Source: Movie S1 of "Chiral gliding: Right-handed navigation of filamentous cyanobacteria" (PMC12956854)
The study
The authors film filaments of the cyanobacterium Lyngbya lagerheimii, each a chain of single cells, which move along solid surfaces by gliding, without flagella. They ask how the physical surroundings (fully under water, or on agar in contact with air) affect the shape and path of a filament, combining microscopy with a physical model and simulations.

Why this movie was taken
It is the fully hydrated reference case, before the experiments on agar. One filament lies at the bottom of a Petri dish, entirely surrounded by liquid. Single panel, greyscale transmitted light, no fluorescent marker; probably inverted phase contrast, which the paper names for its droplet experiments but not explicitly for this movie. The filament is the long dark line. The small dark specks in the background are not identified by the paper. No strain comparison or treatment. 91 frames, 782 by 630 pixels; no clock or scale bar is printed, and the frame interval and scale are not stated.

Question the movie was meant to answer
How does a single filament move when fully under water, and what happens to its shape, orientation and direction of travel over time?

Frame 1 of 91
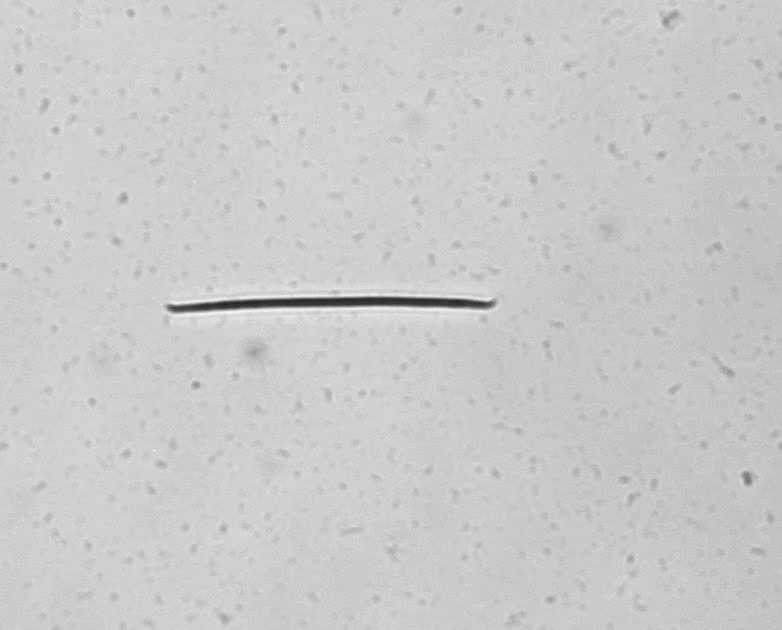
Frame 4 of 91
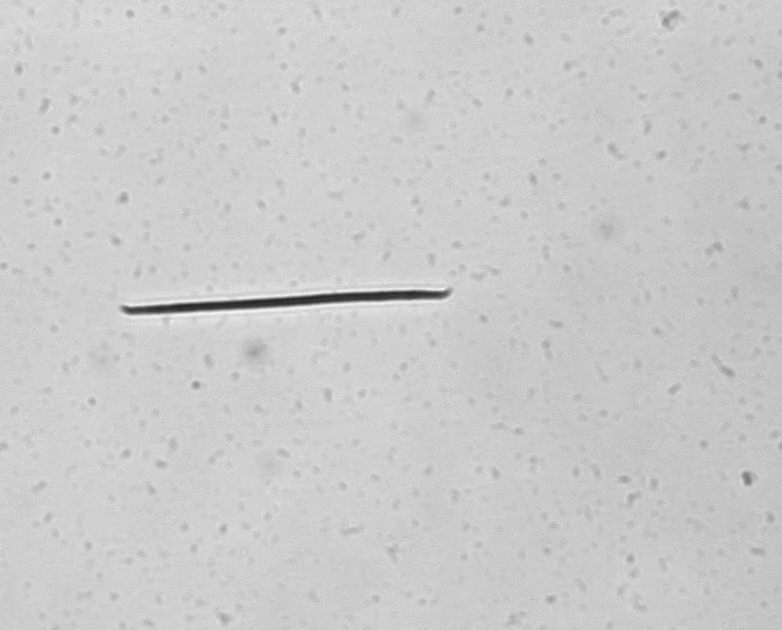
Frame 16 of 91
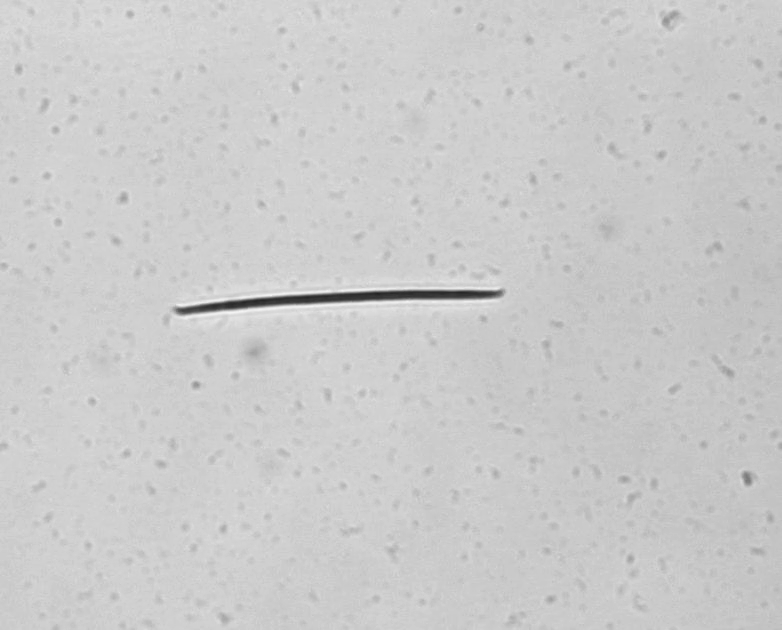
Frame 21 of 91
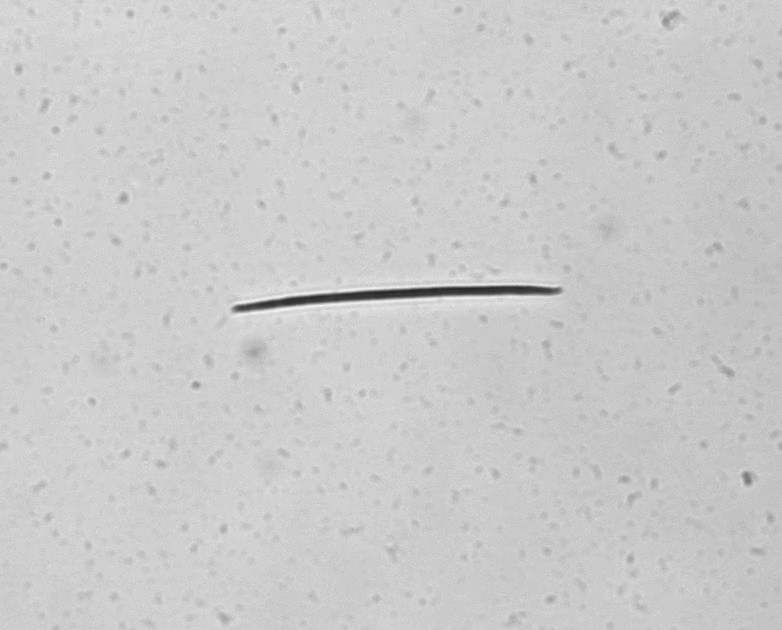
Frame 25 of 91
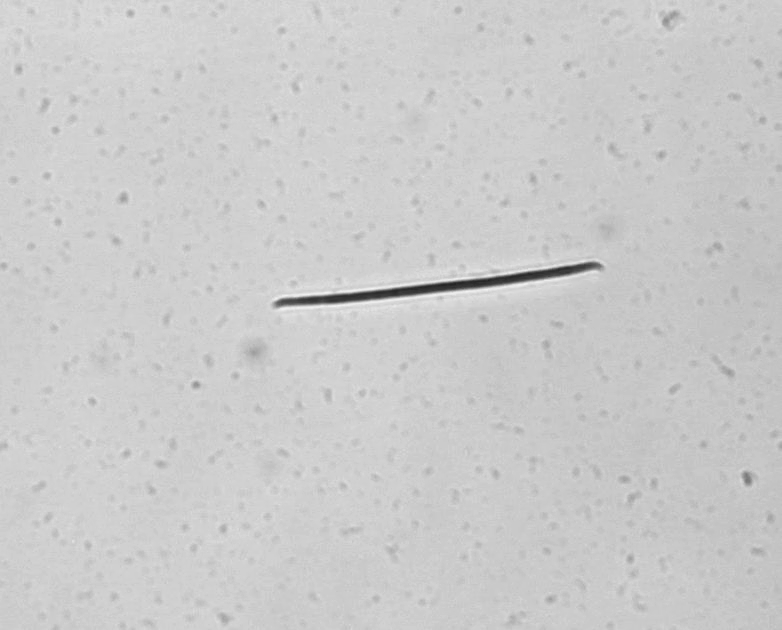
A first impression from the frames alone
Roll phase may be locked to position on the floor and preserved through reversals. Seen, by eye on the contact sheets plus my earlier shape notes: deep arches recur at nearly the same tail positions on separate passes. The tail is in almost the same place in 42 and 62 and in 47 and 66, all deeply arched, although the filament reversed twice between the passes. Weak arches or flips fall between these positions, as at 43 and 63. The arched views at 24, 26, 29, 36, 42, 44 and 47 are spaced by about one-fourteenth of the filament length, or by twice that, and the same spacing extended back roughly predicts the arch at 1 and the straight shape at 13. Inference: if the filament is a screw that unwinds when it backs up, roll angle depends on position and not on time. That is stricter than my earlier claim of a fixed advance per turn. The fit is imperfect: 8, 53 and 56 are straighter than predicted, and the phase does not carry cleanly past 69-73. Coarse sampling allows some coincidence.

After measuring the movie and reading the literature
Gliding filament wobbles with distance travelled
In one filmed cyanobacterial filament, the shape seen from above repeats about once for every fourteenth of its length it glides, as a slightly bent rolling screw would, but it does not return to exactly the same pose at the same place after reversing.

A filament that pulls itself along a helical path rolls as it travels. If it is slightly bent, the roll shows from above as an arch and end hooks that come and go. The first reader proposed that roll angle depends on place alone, so the filament returns to the same pose at the same spot after reversing.

That claim came out against. In 24 pairs of frames from different passes, less than 2.5 px apart, shapes agree no better than after random shifts (p=0.22). Frames 41 and 61 share position and arch but have opposite right hooks. Frame 53, travelling left, is nearly straight where 40 and 60 are deeply arched. Exact locking, simulated with the measured noise, fitted better than the data in all 1000 runs. The matches seen by eye are probably a sampling coincidence: frames 38-46 and 58-66 start almost level and advance about half a pitch per frame, so both alternate in step.

What holds is distance-linked wobble. In 3 of 5 long passes, all rightward, arch and hooks repeat every 23-25 px, one-fourteenth of the filament, beating shuffled frames (p<0.02) and frame number. The two long leftward passes, eight frames each, give no pitch alone; at the pitch fixed by frames 9-33 one fits (p=0.003) and one does not (p=0.11). Fig. 1D's bar makes this about 26 um (inference). In Movie S6 a filament wobbles once per 32-39 um. Roll is the best reading, but only an outline is seen.

Whether the roll unwinds on backing up is less sure from this movie. Frames 49-56 favour it (p about 0.05), 1-8 lean that way (p about 0.2), and the four-frame turn 34-37 goes the other way. A joint fit omitting that turn favours unwinding. The paper states it for filaments under cover-slips, with a screw and nut as analogy.

A looser phase memory is possible. Phases of the five long passes span about 100 degrees, and a common phase beats random shifts at p 0.02 to 0.13 depending on pitch. With one filament this may be chance.

Rotation with travel and tip precession are published in Phormidium, and rotation coupled to gliding in Fluctiforma. The paper calls this movie's filament straight, with small random rotations. What is left as new is a pitch readable in one unconfined filament and evidence against exact retracing. The cause of the slip is untested; faster filming of a marked filament through many reversals would settle it.

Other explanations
1. Exact lock to floor position. For: tied p 0.02-0.06 at pitches 23.2-23.5. Against: close pairs p=0.22, contradictions 41/61 and 40/53, all 1000 exact-lock simulations fit better than the data. ~4%.
2. Distance-linked roll with phase fully reset at each reversal. For: close-pair null. Against: mild clustering of phases. ~65%.
3. Roll keeps its laboratory sense through reversals. For: tied cumulative path fits nearly as well as signed position (0.393 v 0.414); frames 34-37 prefer it; ~16 px steps nearly alias leftward passes (inference). Against: joint fit, 49-56, paper. ~20%.
4. Sampling coincidence behind the eye impression: frames 38-46 and 58-66 start almost level and step ~11 px, about half a pitch, so arches alternate in both. ~65% as its main source.
5. In-plane wagging in time. Against: position beats frame number in 3 of 5 long passes; the other two are ties. ~6%.
6. Floor features bending the filament. Against: one regular pitch over ~280 px in 9-33 and poor cross-pass match. ~3%.

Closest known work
Nearest: PMC4284469 Phormidium sp. KS (opened at passages): clockwise rotation during forward motion and tip precession, less clear in longer filaments; no pitch or reversal-phase test in the passages read.
PMC12956854 (source, opened): screw rotation, handedness kept at reversal; measured on a flattened fluorescent filament, not in this movie.
PMC12286601 Fluctiforma (opened at passages): rotation coupled to translation and speed, cells coordinated through reversals; no test there of whether roll phase returns to the same place.
PMC11178357 (opened at passages): expects helical force to add only rigid-body rotation in free gliding.
Left as new: a wobble pitch read from one unconfined filament, and a test that rejects exact roll retracing in it.

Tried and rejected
First centreline fit failed and was replaced (then 8). End darkness as a roll or focus signal: r -0.22 and 0.12 with hooks, unusable. Pitch 46 px with second harmonic: only ~0.02 R2 more. Predicting each pass from the others: R2 0.57 for 57-67, -0.01 to 0.15 for the other four. Leftward passes alone: no pitch. Drift and duplicates excluded. S6 searched for a reversal: progress stays forward, with a brief slow-down near frame 131.

